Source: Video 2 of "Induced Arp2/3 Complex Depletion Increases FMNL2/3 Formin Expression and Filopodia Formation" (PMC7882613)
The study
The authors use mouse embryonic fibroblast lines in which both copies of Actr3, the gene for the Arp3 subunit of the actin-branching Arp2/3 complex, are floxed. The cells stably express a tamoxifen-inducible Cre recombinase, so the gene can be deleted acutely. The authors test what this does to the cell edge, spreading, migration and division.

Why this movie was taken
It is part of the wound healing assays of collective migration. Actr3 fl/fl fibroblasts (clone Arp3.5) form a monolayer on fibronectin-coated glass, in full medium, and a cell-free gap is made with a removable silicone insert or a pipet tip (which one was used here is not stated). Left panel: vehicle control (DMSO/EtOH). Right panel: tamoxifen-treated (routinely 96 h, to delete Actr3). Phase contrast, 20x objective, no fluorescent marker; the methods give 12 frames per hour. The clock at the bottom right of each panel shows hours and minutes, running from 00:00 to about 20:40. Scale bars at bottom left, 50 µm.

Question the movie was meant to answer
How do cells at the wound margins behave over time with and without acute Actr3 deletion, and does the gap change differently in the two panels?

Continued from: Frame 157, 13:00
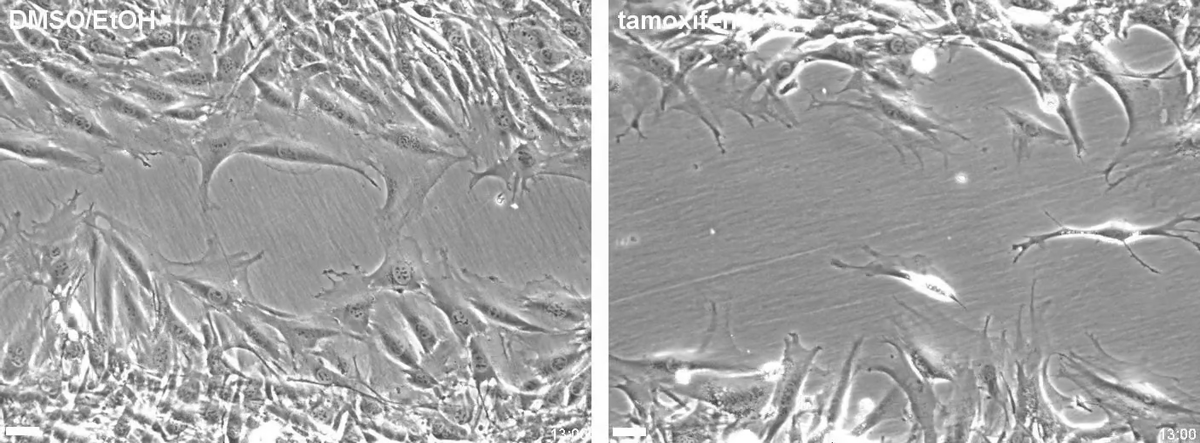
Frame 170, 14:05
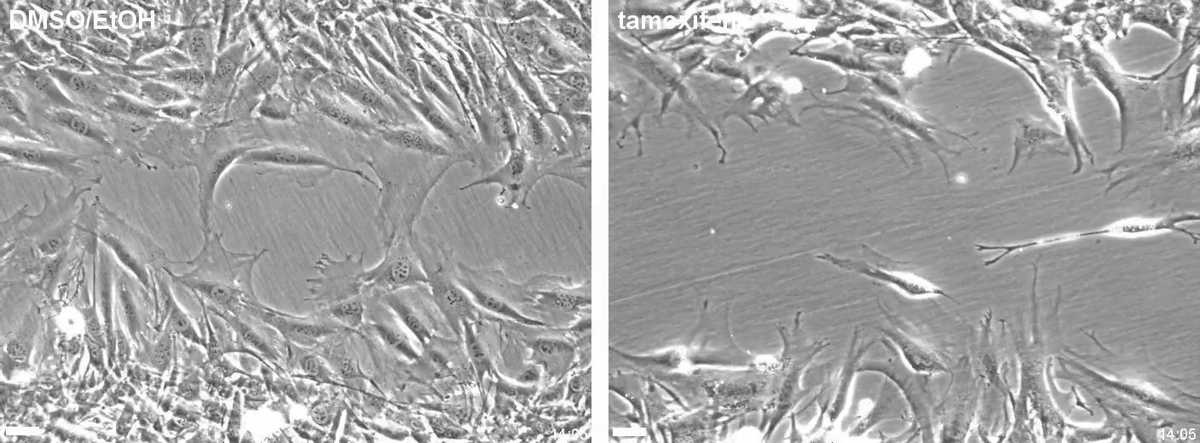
Control fibroblasts are now closing their gap by bridging it. Besides the earlier contact, which is now a broad bridge, an upper cell's process reaches a lower cell by about 13:30, and sheets from both sides converge near a third point. The remaining glass is being divided into pockets bordered by smooth concave arcs, probably under actomyosin tension. One lower cell develops a comb-like front, probably microspikes or folds left as membrane between adhesions withdraws. Another rounds up by 13:10 on a crown of retraction fibres, as cells entering mitosis do; no division is seen yet.

The upper tamoxifen-treated cell stretches along its gap instead of crossing it. Its side prongs vanish by about 13:30, then one end, ending in a fork, extends about 55 µm by 14:05 while the body shifts some 30 µm the opposite way. This suggests competing ends, with the body following the stronger anchor. A refractile thickening in the shaft may be displaced cytoplasm. The lower cell flattens and advances roughly 20 µm. The sphere in the upper sheet stays round until 13:55 and is elongating at 14:05, nearly two hours after rounding: probably a slow mitosis reaching anaphase or cytokinesis. No tamoxifen-treated cells bridge the gap.

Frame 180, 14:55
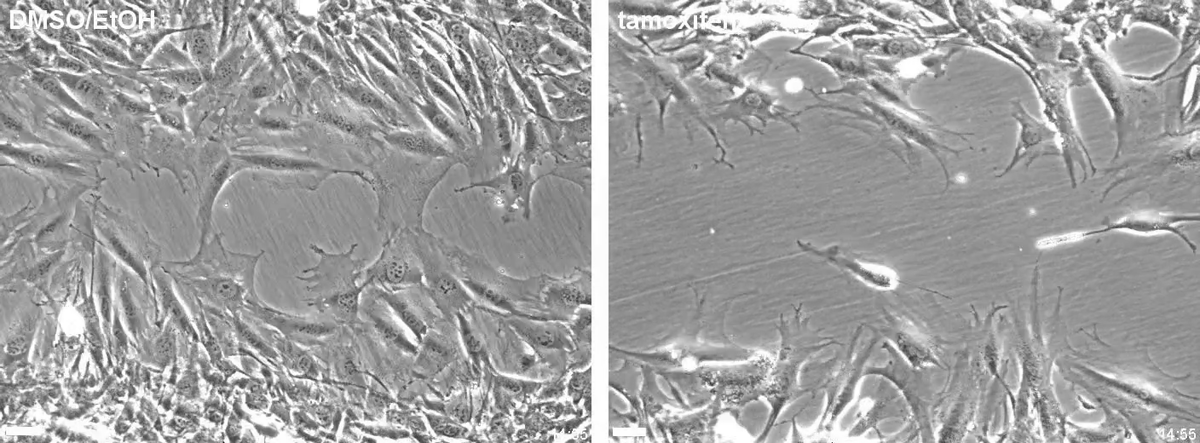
A tamoxifen-treated cell divides. The elongated sphere in the upper sheet is two-lobed by 14:10; from 14:25 one lobe loses its refractility and by 14:55 it has respread a spiky edge, while the other stays round. Cytokinesis therefore proceeds here, though this cell's Arp3 status is unknown.

The upper tamoxifen-treated cell loses its second long-range extension. One fork branch is drawn in by 14:20 while the other holds, then that tip retreats faster and faster, very roughly 75 µm in total, mostly after 14:30, ending as a blunt, refractile club. Tip adhesions probably fail under contraction, and cytoplasm piles up in the shortening process. The body flattens but hardly moves, so the longer reach again failed to hold.

The lower cell is more productive. It loses its webbed side prong, and its body moves roughly 50–60 µm while its single front gains only about 30 µm, leaving a rounded rear and a thin trailing strand. Dropping side protrusions probably focuses traction on one axis, so it already pulls itself onto its front.

Control cells remodel their bridges more than they close the pockets: the comb-fronted cell pushes its fingers forward, and thin lamella with scalloped edges spreads beneath an upper cell. The tamoxifen gap remains unbridged.

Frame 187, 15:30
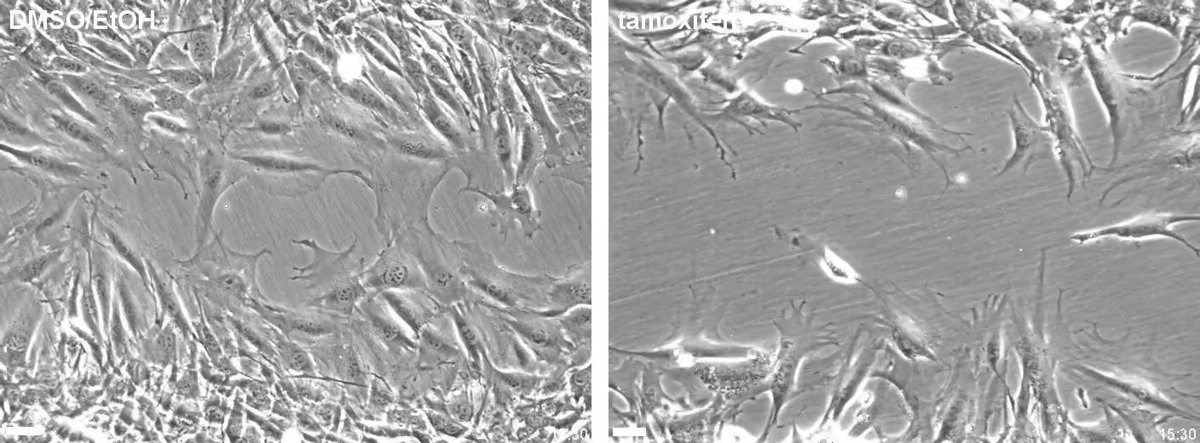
The lower tamoxifen-treated cell is now in a full pulling phase, its body closing on its own front. The body gains roughly 60 µm in 35 minutes, about 1.7 µm per minute and faster than over the previous interval, while the front advances less. The process between them shortens and narrows, the body becomes a compact, refractile spindle, and a thin strand still trails behind. Myosin II is probably contracting the cell against a front patch that now holds. Without a broad lamellipodium this cell can therefore move well, as long as its small anchor survives.

The upper cell shows the opposite outcome. Its blunt club continues to withdraw, about 50 µm, and thins to a dark, pointed end while its body stays nearly in place. The piled-up cytoplasm is probably being drawn back into the body.

In the control sheet, the cell that rounded at 13:10 divides: it elongates and pinches into two lobes at about 15:05, and two elongated daughters flatten side by side by 15:30, about two hours after rounding. The comb-fronted cell pushes its fingers modestly forward, but the pockets persist. A bright sphere on the upper control sheet arrives abruptly at 15:00 and jumps tens of micrometres within five minutes, so it is a loose cell. The tamoxifen gap remains unbridged.

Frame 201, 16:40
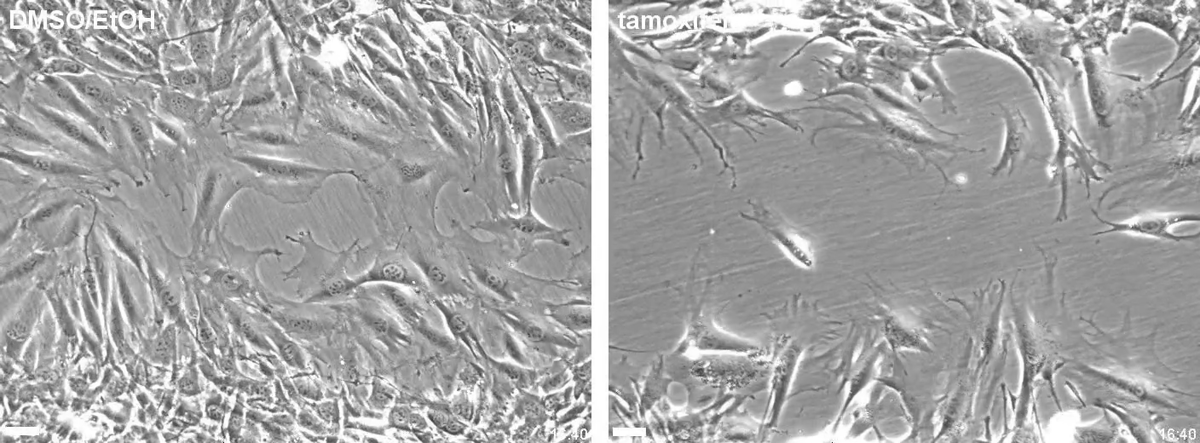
The lower tamoxifen-treated cell keeps crawling, now extending its front as well as pulling its body. The body moves very roughly 65 µm in 70 minutes, close to 1 µm per minute, slower than in the preceding pull but steady. The trailing strand is hardly visible by 15:40, so little holds the rear. Its knobby front splits into a fork by about 16:05, and both branches persist as the body elongates. Two small anchors on linear actin bundles probably share the traction. The cell thus migrates persistently without a resolved broad lamella, though as an individual.

The upper cell, no longer losing length quickly, re-forks its blunted tip but gains no ground. At the upper margin, another cell lengthens a downward process and branches it sideways, reaching out more than translocating. In the upper sheet the second product of the division loses its refractility between 15:55 and 16:10 and lies flat beside the first by 16:40, so that division yields two attached cells.

In control cells, a once spiky upper-margin cell spreads laterally and helps fill its pocket, while a cell body appears in the neighbouring bridge. The sphere on the upper control sheet stays round and refractile, as expected of a loose cell lying on the layer. Only the control gap is bridged.

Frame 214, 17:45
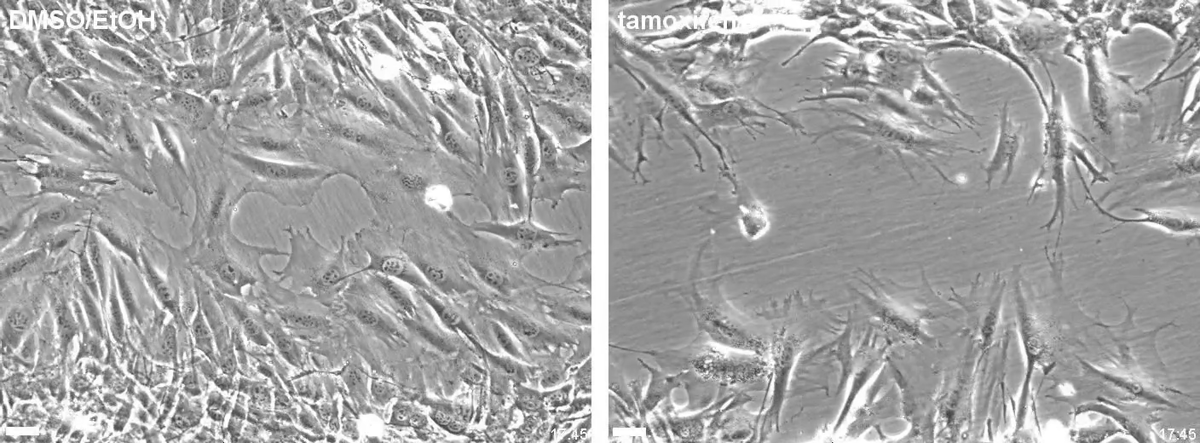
The tamoxifen-treated cells reach one another across their gap, but through thin processes. A front prong of the lower crawling cell meets the tip of an upper-margin process at 16:55; the cell then draws its body very roughly 80 µm toward that contact and is compact and refractile by about 17:25. Myosin II probably pulls it onto this anchor, on glass or on the neighbour itself. At about 17:00 a process of the upper bipolar cell joins a side branch of the downward-reaching cell, and by 17:25 that cell's tip is linked to a process from the lower margin by a slender strand that is still thin at 17:45. The downward-reaching cell also shows a thicker, granular body within its shaft, so reach is becoming displacement. Most of the gap's length stays unbridged.

Control fibroblasts fill their pockets with membrane: the comb-fronted cell broadens behind short spikes and a neighbouring pocket narrows, consistent with Arp2/3-driven lamellar spreading. A bright, ragged sphere appears beside that pocket abruptly by 17:25 while the adjacent nucleated cell stays flat, suggesting a settled drifting cell, not mitosis. In contrast, a spread cell in the upper control sheet rounds up in place at 17:20–17:25, leaving retraction fibres and keeping a dark centre, as in mitotic entry.

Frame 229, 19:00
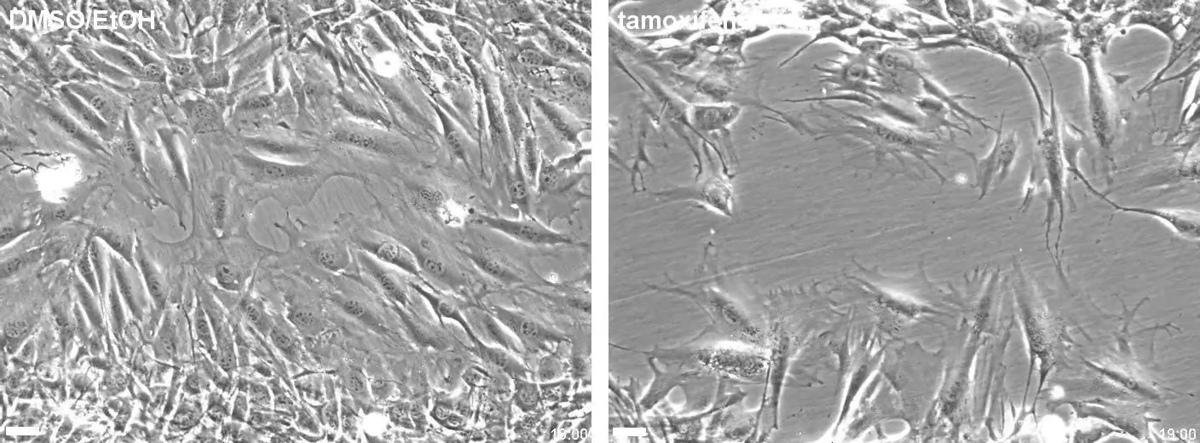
Control fibroblasts keep closing their remaining pockets by spreading thin membrane. The formerly comb-fronted cell loses most of its spikes behind a smoother lamella, and the glass enclosed by curved edges shrinks, consistent with renewed branched-actin protrusion and adhesion.

A flat cell near one side pocket pulls in its edges at 17:45 and is a sphere with a dark centre by 17:55, tethered by retraction fibres. It enlarges at 18:35, is bilobed by 18:40 and ragged by 18:50–19:00. The timing fits mitosis entering cytokinesis about 45 minutes after rounding, but halo saturation hides any daughters, and blebbing death remains possible. The cell that rounded in the upper sheet at 17:20 is still a sphere.

The lower tamoxifen-treated crawler leaves its compact phase. It gains very roughly 70 µm toward the upper margin, mostly after 18:15, and respreads into a concave-sided, pronged cell among the upper processes, so it has crossed the gap. The contact there apparently did not stop it. The downward-reaching cell keeps thin links to the lower process and to the bipolar cell; a thick side process beside it collapses to a triangular stub by 18:15, then thins. The tamoxifen gap, still open along most of its length, is down to about half its starting area, as rows of lower cells also push fringed, spiky edges forward.

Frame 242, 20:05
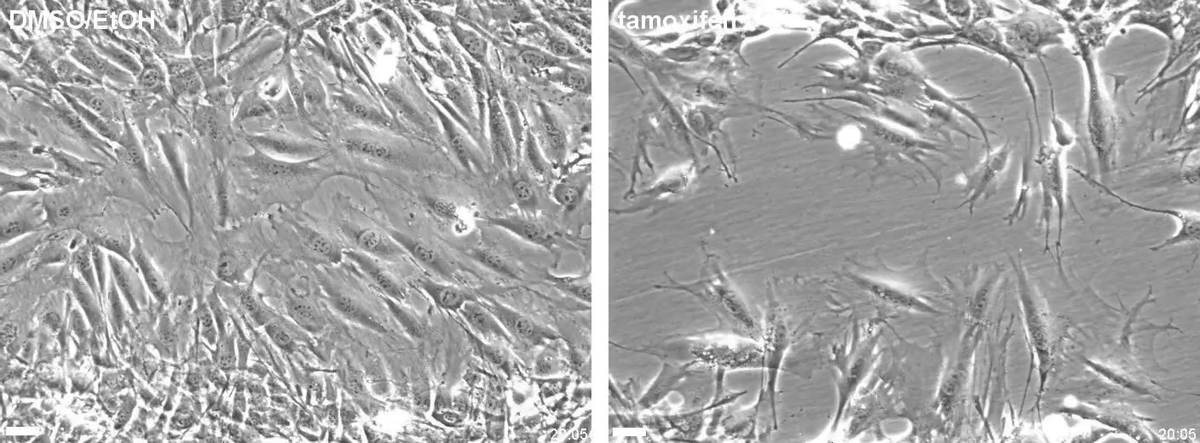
Control fibroblasts have almost sealed their gap. Opposing lamellae spread across the central pocket until only small arcs of free edge remain. One pocket near the side of the field becomes smaller and rounder with a steep, bright rim, as if border cells tense around it while it shrinks. The bilobed control cell has darkened into separate elongated bodies by 19:20–19:30 that merge into the sheet, which argues against blebbing death and supports completed division. In the upper sheet, the cell rounded since 17:20 elongates at 19:40 and stretches into two lobes by 19:50, so it too is dividing.

In the tamoxifen-treated population, the former lower crawler pulls in its corner facing the gap and polarises along the upper margin. A process with a dark, knobby tip flares at about 19:25–19:45, and the body follows very roughly 60 µm, again probably by contraction onto a narrow anchor, but now sideways. Beside the downward-reaching cell, the thin, stub-like body lets go of its lower attachment at 19:25–19:30, recoils along a strand and becomes refractile; the shaft keeps its granular body, its tip gains no ground, and the bipolar cell's thread still reaches it. Directions are poorly aligned and the gap stays open along most of its length, though with under half its starting area.

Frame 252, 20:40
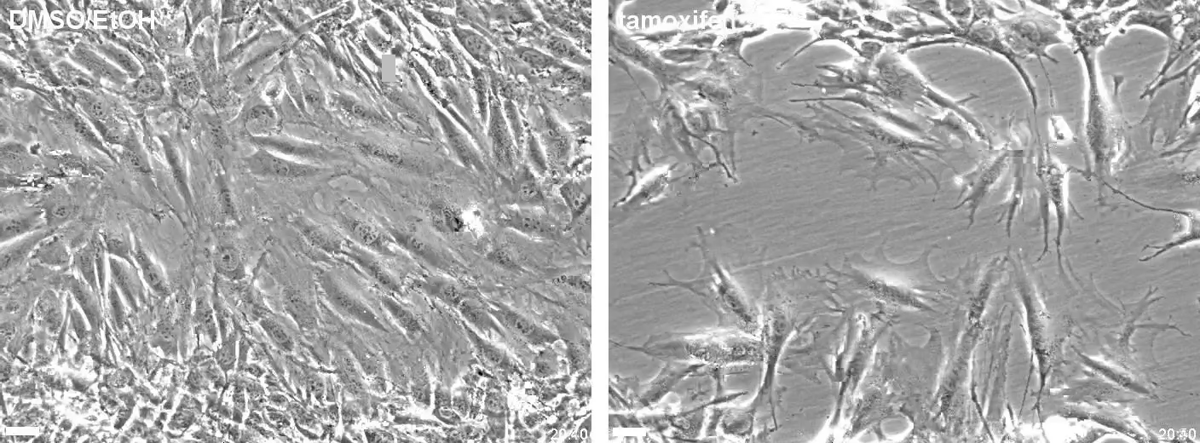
Control fibroblasts finish sealing their gap into an almost continuous sheet. The rounded pocket near the side of the field shrinks to a remnant as membrane, probably driven by Arp2/3, spreads over it, and only faint crescents of free edge remain in the centre. The two-lobed cell in the upper sheet darkens into separate, flattening bodies by about 20:25–20:45, completing another control division. Blocky dark and grey patches in the last frame are image corruption.

The tamoxifen-treated population remains open along most of its gap, but not unchanged: roughly 40% of the starting area is still bare. The refractile body beside the downward-reaching cell separates from it and rounds into a distinct, bright cell or cell fragment, while the granular shaft and its pronged tips stay nearly fixed. The slender links to the lower process and to the bipolar cell persist without widening into a bridge. The former crawler narrows into a spindle along the upper margin, and faint, scalloped membrane fringes one lower cell, so thin protrusion persists.

Over the movie, these cells still extend, crawl and advance their margins, but start later and take about twice as long over each stage of closure. Narrow, often short-lived anchors and poorly aligned polarity partly replace the broad advance that closed the control gap. One field per condition cannot exclude contributions from cell density or loss.

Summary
Fibroblasts beside free space polarise, push out actin-driven protrusions, anchor them to fibronectin and pull their bodies forward with myosin. At 00:00 the gaps are about 490 µm (control) and 530 µm (tamoxifen). By 02:40 control cells protrude along much of both margins, and by 05:40–07:05 bodies and nuclei follow on a broad front, as expected if Arp2/3 builds their lamellipodia. Opposing control lamellae first meet at about 12:20 and form a membrane bridge by 13:00. Bridges then divide the glass into concave-edged pockets, which spreading membrane fills until the sheet is almost continuous by about 20:30.

Tamoxifen-treated cells reach out mostly with narrow, forked processes, probably built from linear actin and microtubules, plus a few thin, spiky-edged sheets. One upper cell pulls free at 09:10–09:40, then loses two long extensions, at 12:05–12:40 and 14:20–15:30. A lower cell crawls right across the gap, reaching an upper process at 16:55 and settling among the upper cells by 19:00. Both margins also advance, late and slowly. Cells divide in both panels (tamoxifen about 14:10; control about 15:05, 18:40 and 19:50).

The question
The gap clearly changes differently. Control cells have covered half of their open area by about 09:15 and nearly all of it by 20:00; tamoxifen-treated cells need until about 18:30 for half, and about 40% is still bare at the end. Their closure is thus delayed and roughly half as fast, not absent. Margin behaviour differs too: control cells advance as a broad, connected front, tamoxifen-treated cells with spiky processes and some lone, poorly aligned crawling.

The movie therefore answers the descriptive question clearly, but attributes the difference to Arp3 loss only partly. It shows one field per condition, with no Arp3 readout and no tamoxifen-treated cells lacking floxed Actr3. Cell density, death or drug effects could contribute.

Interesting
1. Tamoxifen-treated processes grow at 1–1.5 µm per minute but can collapse at 5–7 µm per minute, sometimes without moving the body. Anchoring, rather than extension, may limit migration. In epithelial cells, Arp2/3 inhibition likewise spares protrusion rate but cuts nascent adhesions (PMC4072770). Moderately sure, from a few cells. Test with paxillin imaging and traction force microscopy, plus formin or microtubule inhibition.

2. The lower tamoxifen-treated cell crawls at up to about 1.7 µm per minute with no resolved broad lamella, and moves best after losing its side prongs and tail. Fibroblasts lacking the WAVE complex can also move with one thin pseudopod (PMC7407199). Arp3 loss may impair shared direction more than single-cell speed. Tentative: one cell, deletion unverified. Test by tracking many cells, isolated and at margins, then staining each for Arp3.

3. Contacts across the gap mature differently. A control contact widens into a bridge within about 40 minutes, and pockets then fill; tamoxifen contacts formed at about 17:00–17:25 stay thread-like for over three hours. Lamellipodia may be needed to broaden contacts as well as to reach them. Sure of the sequence, from few contacts. Test with labelled actin and myosin, laser cutting of pocket arcs, and acute Arp2/3 or myosin inhibition once contacts form.

